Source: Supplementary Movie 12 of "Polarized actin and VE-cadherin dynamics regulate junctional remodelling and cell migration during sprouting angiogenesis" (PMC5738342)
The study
The authors use cultured human umbilical vein endothelial cells (HUVEC), gel sprouting assays and rodent retinas to examine how VEGF affects cell shape, cell junctions, the cytoskeleton and migration.

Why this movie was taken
To follow the ARP2/3 complex, which builds branched actin, in living cells within a confluent layer. HUVEC express EGFP-p20 (green), a fluorescently tagged ARP2/3 subunit. VEGF was added 24 h before recording by spinning disc microscopy. Single panel, one channel. Overlays drawn by the authors: white dotted line, outline of one elongated cell (first frame); blue dotted oval, labelled nucleus; red dashed bracket, labelled leading edge. A white arrow and an open arrowhead appear later; they are not explained in the frames. Scale bar 10 µm. The printed clock runs from 00:00 to 31:00 and is labelled hh:mm, but the matching figure uses mm:ss, so it probably spans about 31 min.

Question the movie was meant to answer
Where and when does EGFP-p20 signal appear in a VEGF-treated cell, and how does it change over time?

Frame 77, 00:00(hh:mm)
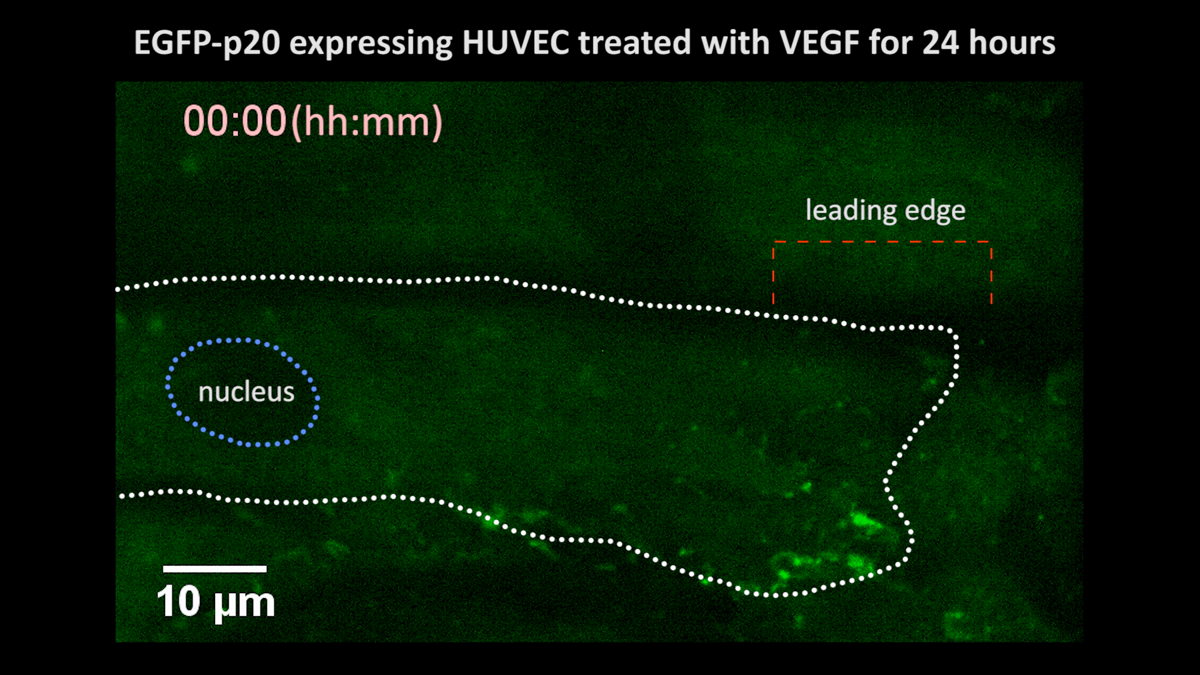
This endothelial cell lies in a confluent layer, so any protrusion it makes must push under or over a neighbour while VE-cadherin junctions keep the two attached. ARP2/3, once activated by WAVE- or N-WASP-type factors, binds existing actin filaments and nucleates side branches, and the resulting network pushes the membrane outward. Earlier work in endothelium describes small, short-lived ARP2/3-driven lamellipodia at junctions, where VE-cadherin has become locally sparse; the overlap they create allows new adhesions to form. EGFP-p20 shows where the complex concentrates, though not directly how much actin it is building. The movie asks whether, after 24 h of VEGF, this happens all around the cell or mainly at one end.

The cell is already elongated and polarised, with its nucleus some 65 µm behind the end labelled as leading. Most p20 is a dim, diffuse cytoplasmic pool, presumably complex not built into branched networks. The complex is strongly concentrated in patches and a curved band at one corner of the leading end, with weaker clusters along the adjoining lateral border; the opposite corner has only faint spots. The corner is probably a site of active branching, but vesicle-associated ARP2/3 could also give bright spots, and a single frame cannot show protrusion or migration.

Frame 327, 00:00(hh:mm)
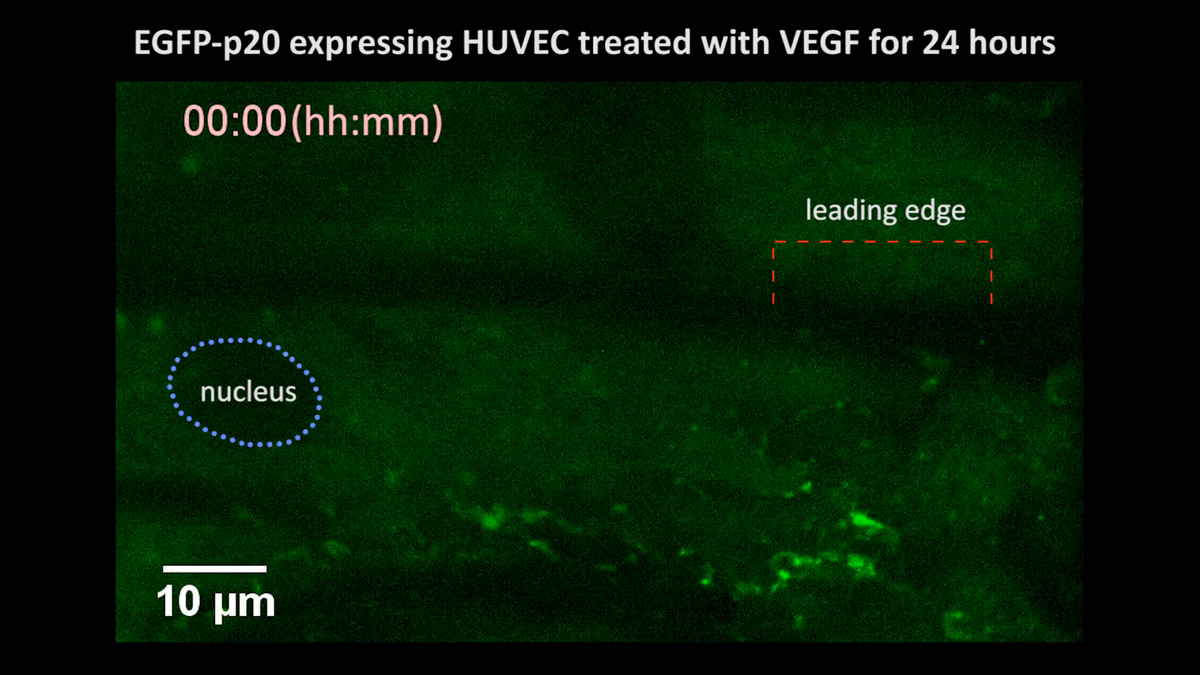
The cell has not had time to change: the clock still reads 00:00 and the p20 pattern is the same, so this is the same moment with the drawn outline removed. What is gained is a clearer view of the border it covered.

ARP2/3 sits along that lateral border as a broken chain of small clusters, running from the bright corner back roughly 35-40 µm toward the nucleus, with fainter traces beyond. The opposite long side has almost none. This asymmetry extends the earlier reading: p20 is enriched at one leading corner and, more weakly, along one flank. Separate clusters rather than an even line would suit local, intermittent branching at the junction, though their lifetimes have yet to be seen. Some clusters lie on or just outside the former outline, so they could belong to the neighbour, since p20 does not mark which cell owns a shared border.

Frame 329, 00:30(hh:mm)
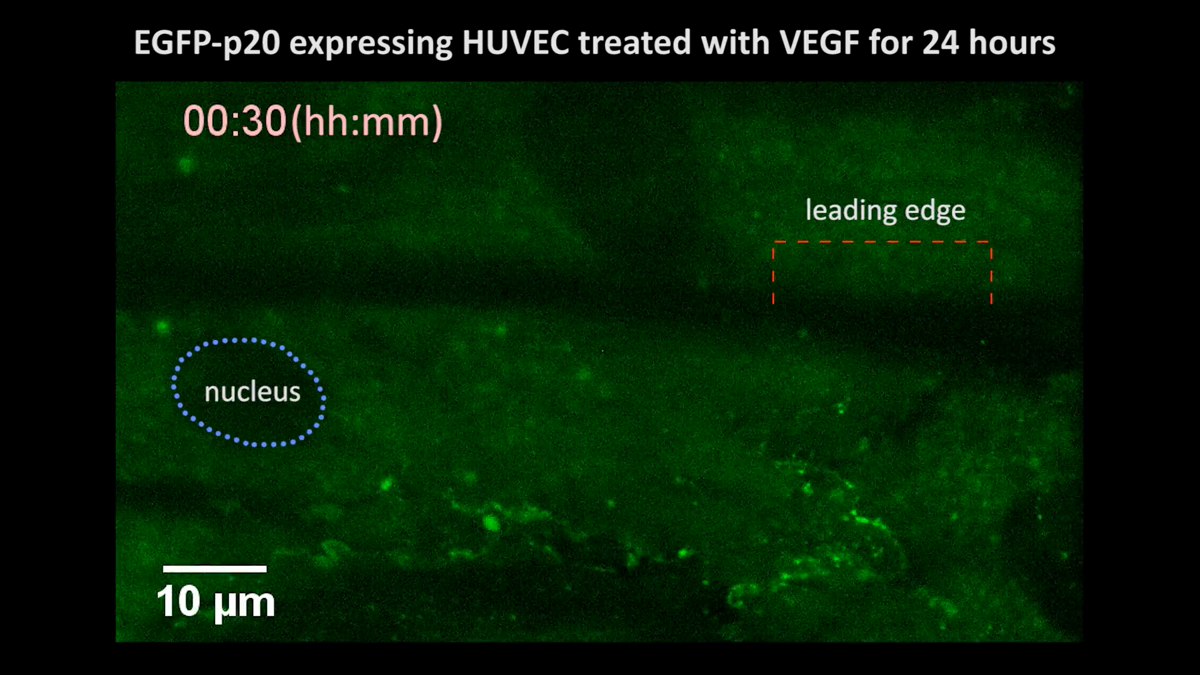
ARP2/3 is redistributing quickly at the active corner, with older concentrations dispersing as new ones form nearby. The two compact p20 patches have faded or spread, and a thin, curved line now runs along the outer side of that corner. Farther along the leading end, where there were only isolated spots, p20 forms a beaded line. A small hook has brightened where this end meets the lateral border. If the clock is in mm:ss, this took about 30 s, a plausible time for branched networks to assemble and disassemble in lamellipodia.

A thin, outwardly convex line is the shape expected of ARP2/3 recruited just behind a protruding membrane, so part of this corner is probably pushing over or under its neighbour. Any advance is only about 1 µm, and a small focus shift could contribute, since the diffuse signal also changed. Along the flank, one bright cluster persists while others have changed, so lifetimes differ. The opposite long side remains nearly empty.

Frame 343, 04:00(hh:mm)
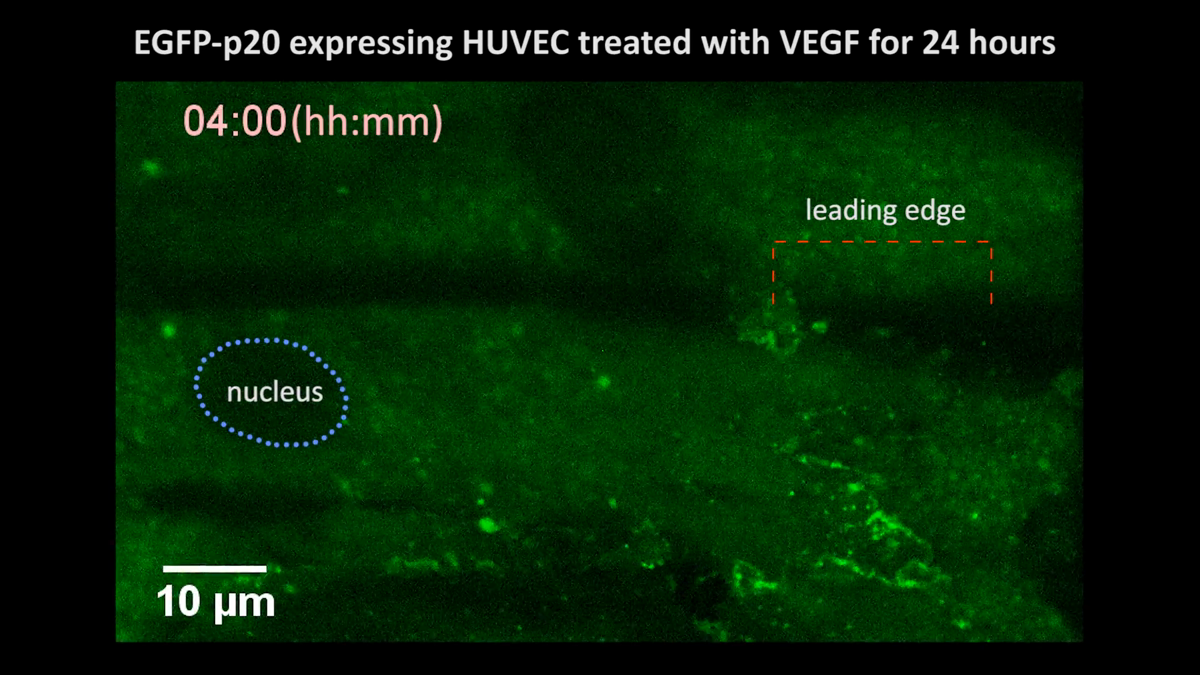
Branched-actin assembly is working in short bursts: ARP2/3 gathers into patches about 5-7 µm across, spreads to their rims, then disperses. Along the flank, one cluster grew into a compact patch by about 02:30, opened into a ring by 03:00 and had broken into spots by 03:30, leaving only a faint ring now. A larger p20 ring at the leading end came and went within about two minutes. If the clock is mm:ss, these lifetimes fit the intermittent junctional lamellipodia known from other endothelial work, although dorsal ruffles or macropinocytic cups could also make rings.

The opposite long side is no longer empty: a p20 patch has formed at its border near the leading end and become broad and ragged, so my earlier one-sided reading was too narrow, though a neighbour could own it. The active corner keeps rebuilding its loops and lines, and the thin arc that outlines it has crept forward by about 2.5 µm since 00:30. The marked nucleus has shifted about 2 µm the same way, so the corner and cell body are probably advancing together.

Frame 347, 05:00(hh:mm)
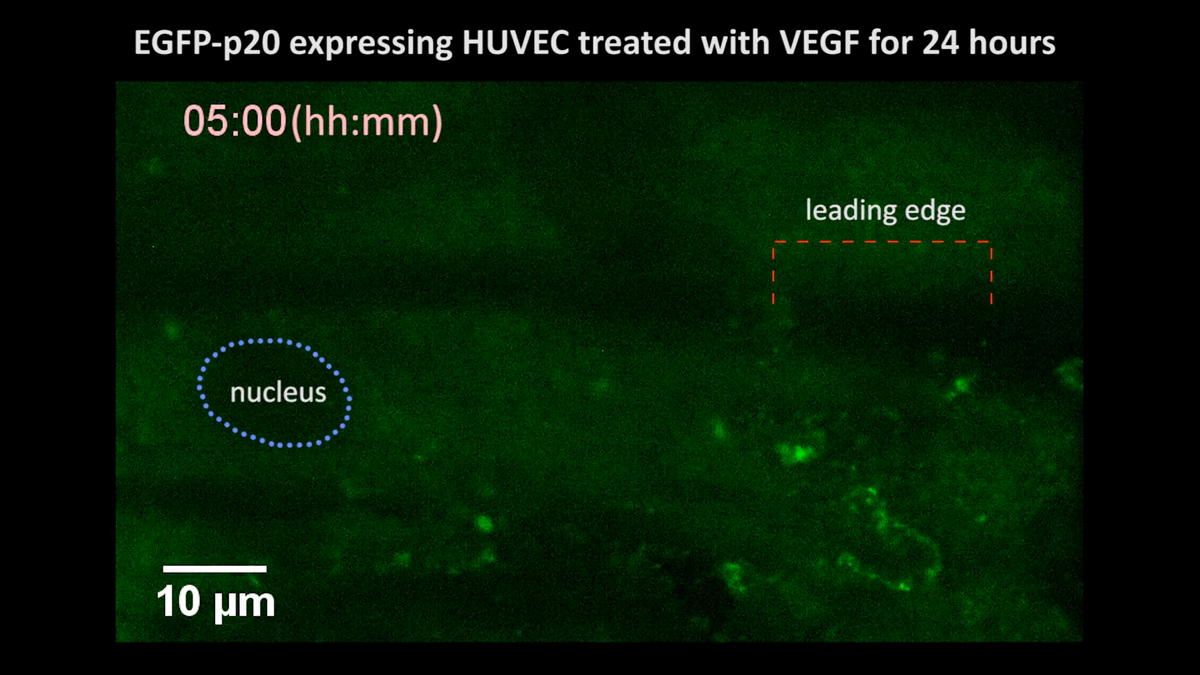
The leading corner now organises ARP2/3 into one rounded lobe, as a broad lamellipodium would. The scattered corner patches have given way to a thin, nearly continuous p20 arc, outlining an area about 8-9 µm wide and bulging away from the nucleus. Its front lies roughly 1 µm farther out, so protrusion is likely but modest, and whether the lobe slides over or under the neighbour cannot be seen.

Elsewhere branching stays brief. Along the leading end, a fan-shaped patch appeared beside the beaded line at 04:30 and was gone by 05:00, while a faint spot at the line's rear end grew into a compact patch. Another patch strengthened ahead of the cell, perhaps in a neighbour. The patch on the opposite long side had largely dispersed by 04:30, so activity there was transient, whereas the leading corner keeps re-forming its network.

The diffuse pool dimmed everywhere by 05:00, suggesting a focus shift, so the loss of small spots means little.

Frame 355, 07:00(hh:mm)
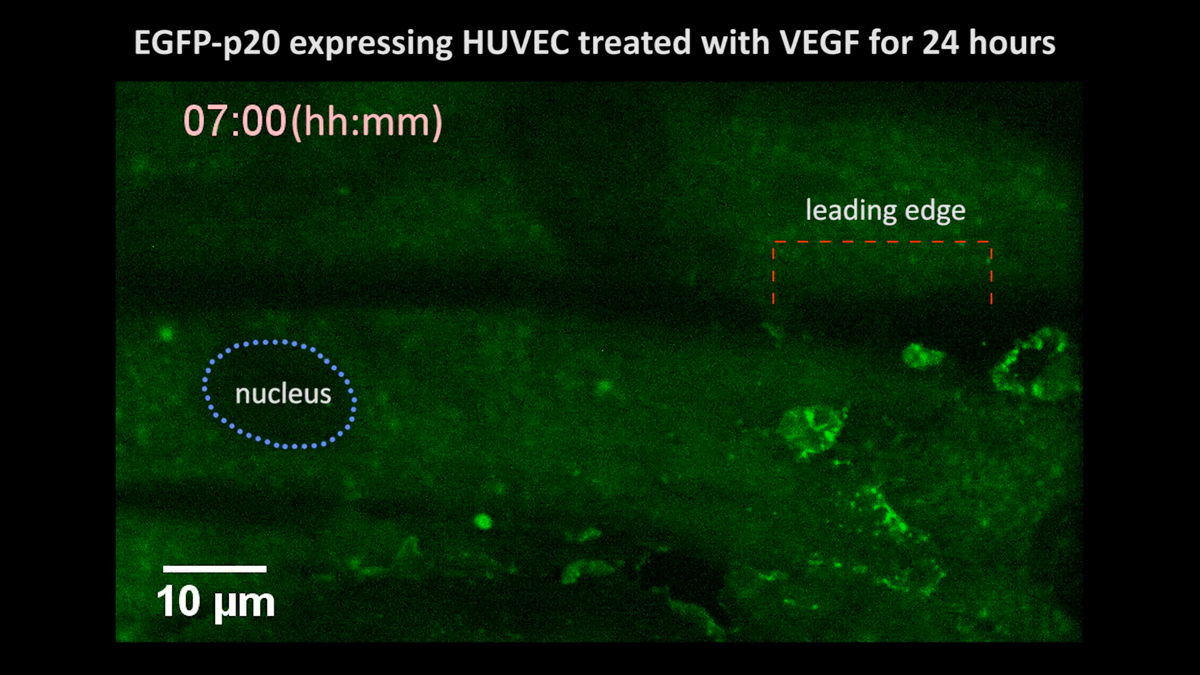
ARP2/3 is being recruited in repeated bursts, sometimes twice at the same site. The p20 patch at the rear end of the leading-end line brightened by 05:30 and broke into faint arcs by 06:00. A compact patch re-formed there at 06:30 and widened from about 3 to 6 µm by 07:00. Rapid spreading followed by breakdown suggests local activation, probably through Rac and WAVE, soon limited by inhibition or network turnover; reuse of the site suggests a lasting local cue, perhaps a weak stretch of junction.

Ahead of the cell, a p20 patch grew into a ring over 7 µm wide with an empty centre, as if branching had moved to an expanding rim; a neighbour could own it. A ruffle or macropinocytic cup remains possible.

The leading corner's arc has become beaded but has not advanced further, so its lobe is being maintained rather than extended. Thin p20 ribbons now line the flank, so branching there has resumed. The marked nucleus moved forward roughly another 0.5 µm. Diffuse signal also rose, so shape changes are safer evidence than brightness.

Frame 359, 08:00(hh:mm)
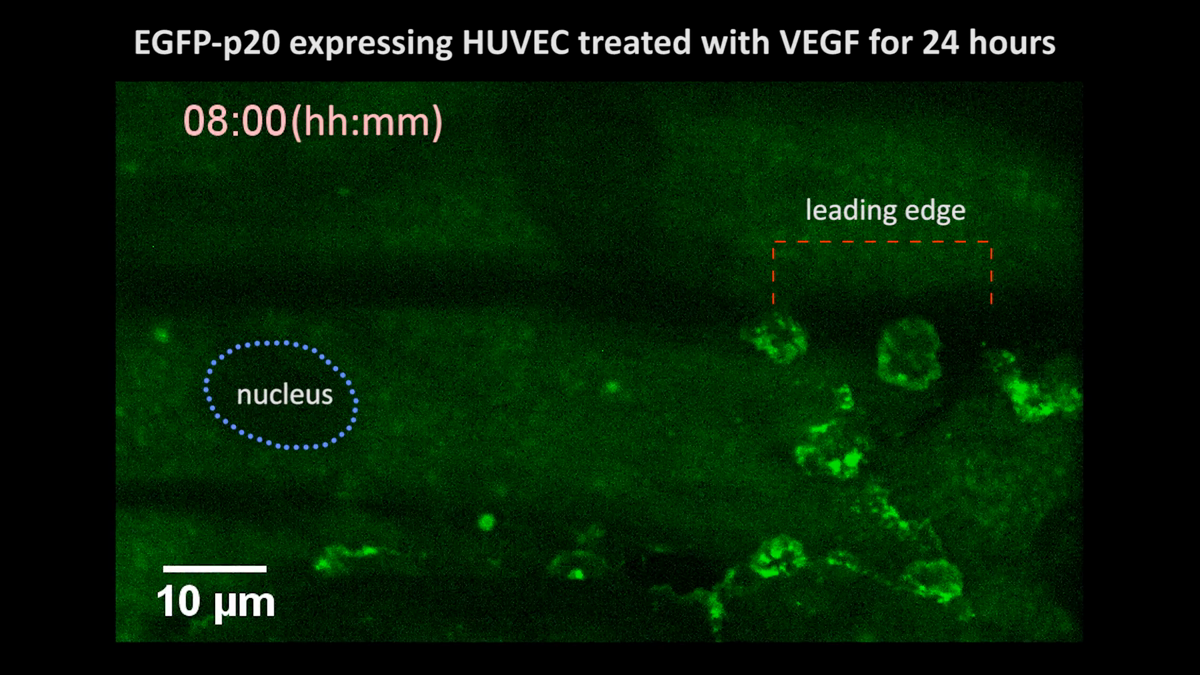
The cells around this leading end are now firing several branched-actin bursts at once, and one shows the sequence clearly. Within a minute, a p20 patch ahead of the cell grew from about 4 × 2.5 µm into a filled disc, then a ring about 6 × 7 µm with a dim centre. This supports the idea that assembly moves to an expanding rim while older network behind it loses ARP2/3. The rim advanced at roughly 1-2 µm/min, plausible for a lamellipodium, although a ruffle cup and ownership by a neighbour remain possible.

Neighbouring sites are out of phase: the older ring ahead has collapsed into clumps, and the leading-end patch widened before fragmenting. New patches have appeared on the flank and where the opposite long side meets the leading end, suggesting mainly local triggers. At the active corner, the beaded lobe has given way to a compact patch bulging about 1 µm farther, so "maintained" was too static: the corner is rebuilt by successive bursts.

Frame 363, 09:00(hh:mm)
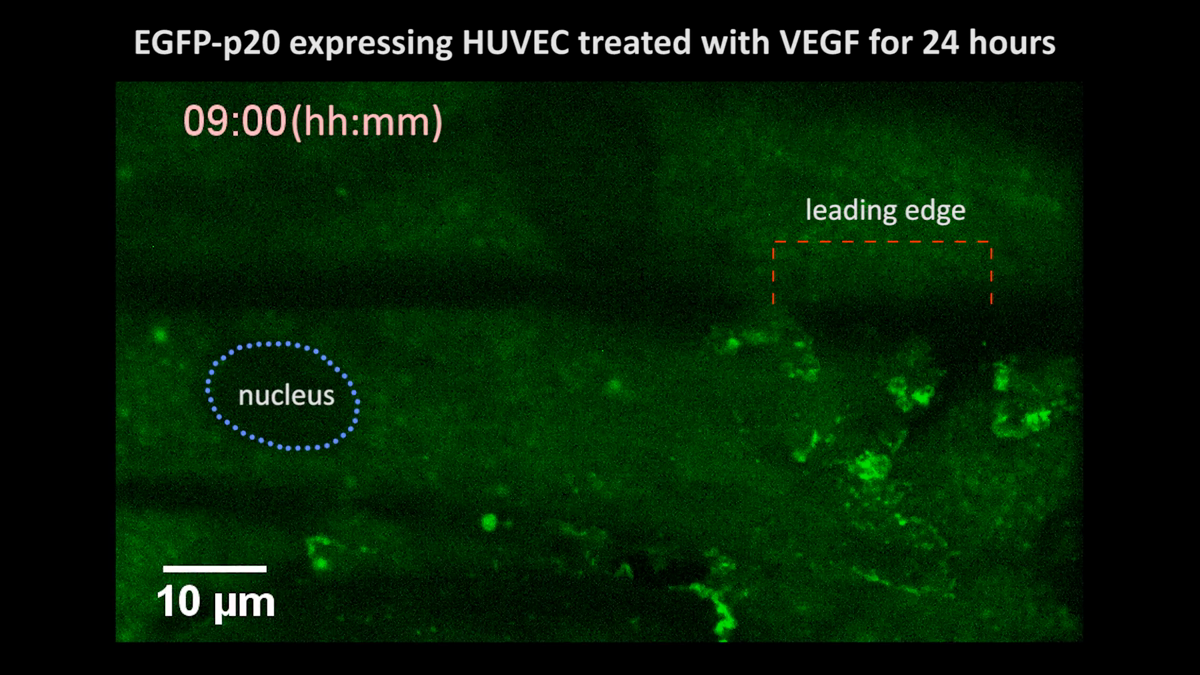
Most of the bursts caught at 08:00 are now ending, so ARP2/3 recruitment at a site lasts only about one to two minutes. The ring ahead of the cell widened sideways and brightened on the side facing the cell, then broke by 09:00 into a few clumps 2-3 µm across. The large flank patch lasted another half minute, then vanished. At the leading-end site, p20 condensed into a bright spot and spread again into a patch about 4 µm wide, supporting a local cue that re-triggers branching.

The active corner's patch faded to a thin border line and scattered spots. Its outermost p20 has drawn back by up to 1 µm, so the bulge I noted at 08:00 was not visibly held, though p20 loss alone does not prove membrane retraction. At the opposite corner, by contrast, a compact patch extended into a broken arc about 10 µm long.

Off the flank, a hook of p20 has become brighter and thicker, suggesting more sustained assembly there. It starts at the edge of a small dark area that looks like a gap between cells and runs away from this cell, so it probably marks a border between two neighbours.

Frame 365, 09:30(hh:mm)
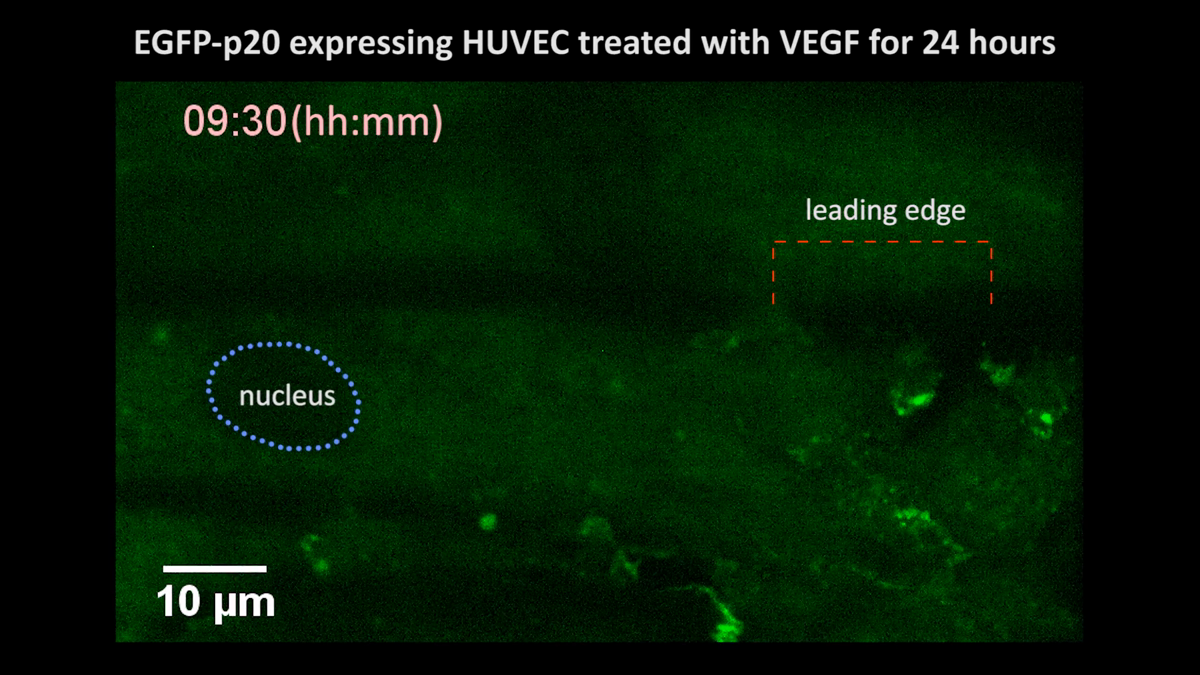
ARP2/3 is shifting from one leading-end site to another within about 30 s. The re-triggered patch from 09:00, about 4 µm wide, has dispersed to faint spots. At the active corner, one bright spot has grown into a cluster about 3 µm wide, drawn out into a beaded line toward the corner's tip, together about 8 µm long. So the corner has entered another burst after its lull, though this looks more like refilling its border than clear advance. Cells may be sharing a limited pool of ARP2/3 or Rac-WAVE activity between sites, but chance timing would look the same.

Ahead of the cell, the broken ring has condensed into a bright bar and a small spot, and the arc beside it, probably in a neighbour, has mostly gone. The opposite corner's arc has also nearly faded. A faint loop about 3 µm wide has formed on the flank.

The hook beyond the flank persists, thinning beside the gap while its far end condenses into a dense clump, so assembly there, probably in neighbours, is moving along the border rather than fading. Diffuse signal dimmed too, making gains firmer evidence than losses.

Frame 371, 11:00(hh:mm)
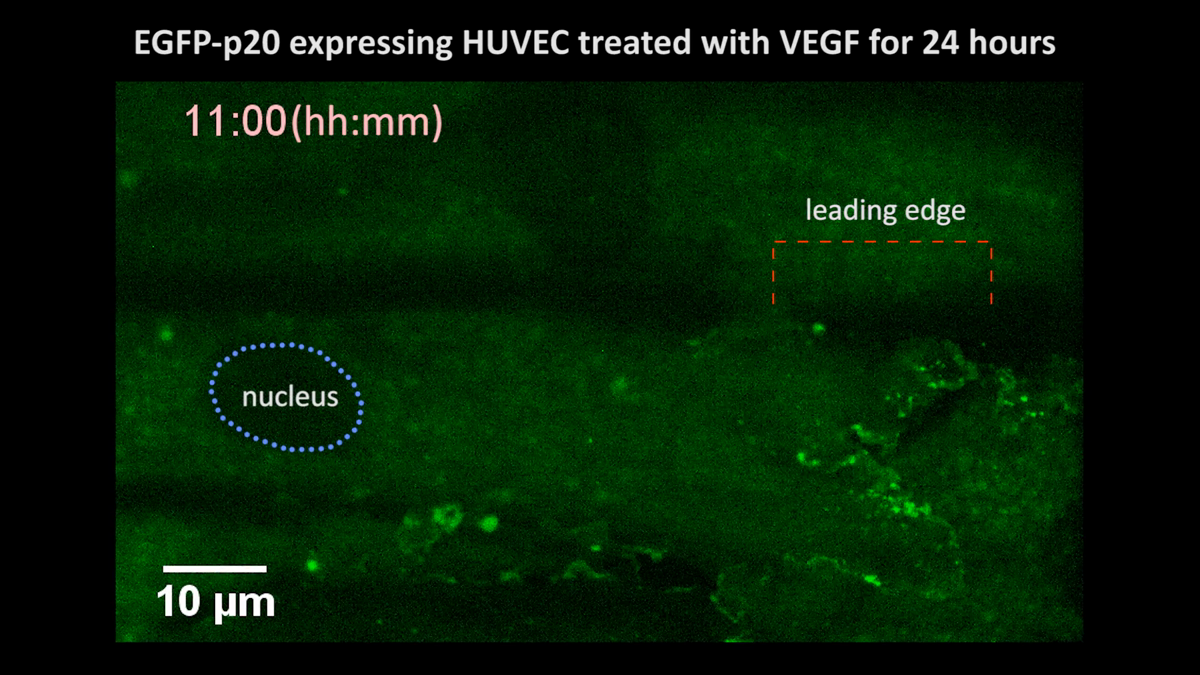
ARP2/3 recruitment is joining up along the leading end, where separate bursts had dominated. By 11:00 clusters and thin p20 lines form a jagged, nearly continuous band of about 15 µm, from the active corner toward the sites ahead. Diffuse signal rose too, but that would not create these new line segments. Neighbouring stretches of junction may now be activated together. Because the corner, leading end and flank are active at once, my idea at 09:30 that sites compete for a limited pool looks weaker.

Ahead of the cell, the condensed bar opened into a faint loop about 6-7 µm across by 10:30, then became beaded, so this site also re-fires. The corner's clusters scattered and regrouped. Its curved outline returned about where it stood at 09:30, but nearly 2 µm ahead of its 07:00 position, so the corner is gaining ground in small steps.

The adjoining flank built a beaded line by 10:30. Nearer the nucleus, a small patch became a ring about 3 µm wide within 30 s. The hook beyond the gap curled into a loop by 10:30, then gave way to thin traces, so that neighbouring border also cycled, though more slowly.

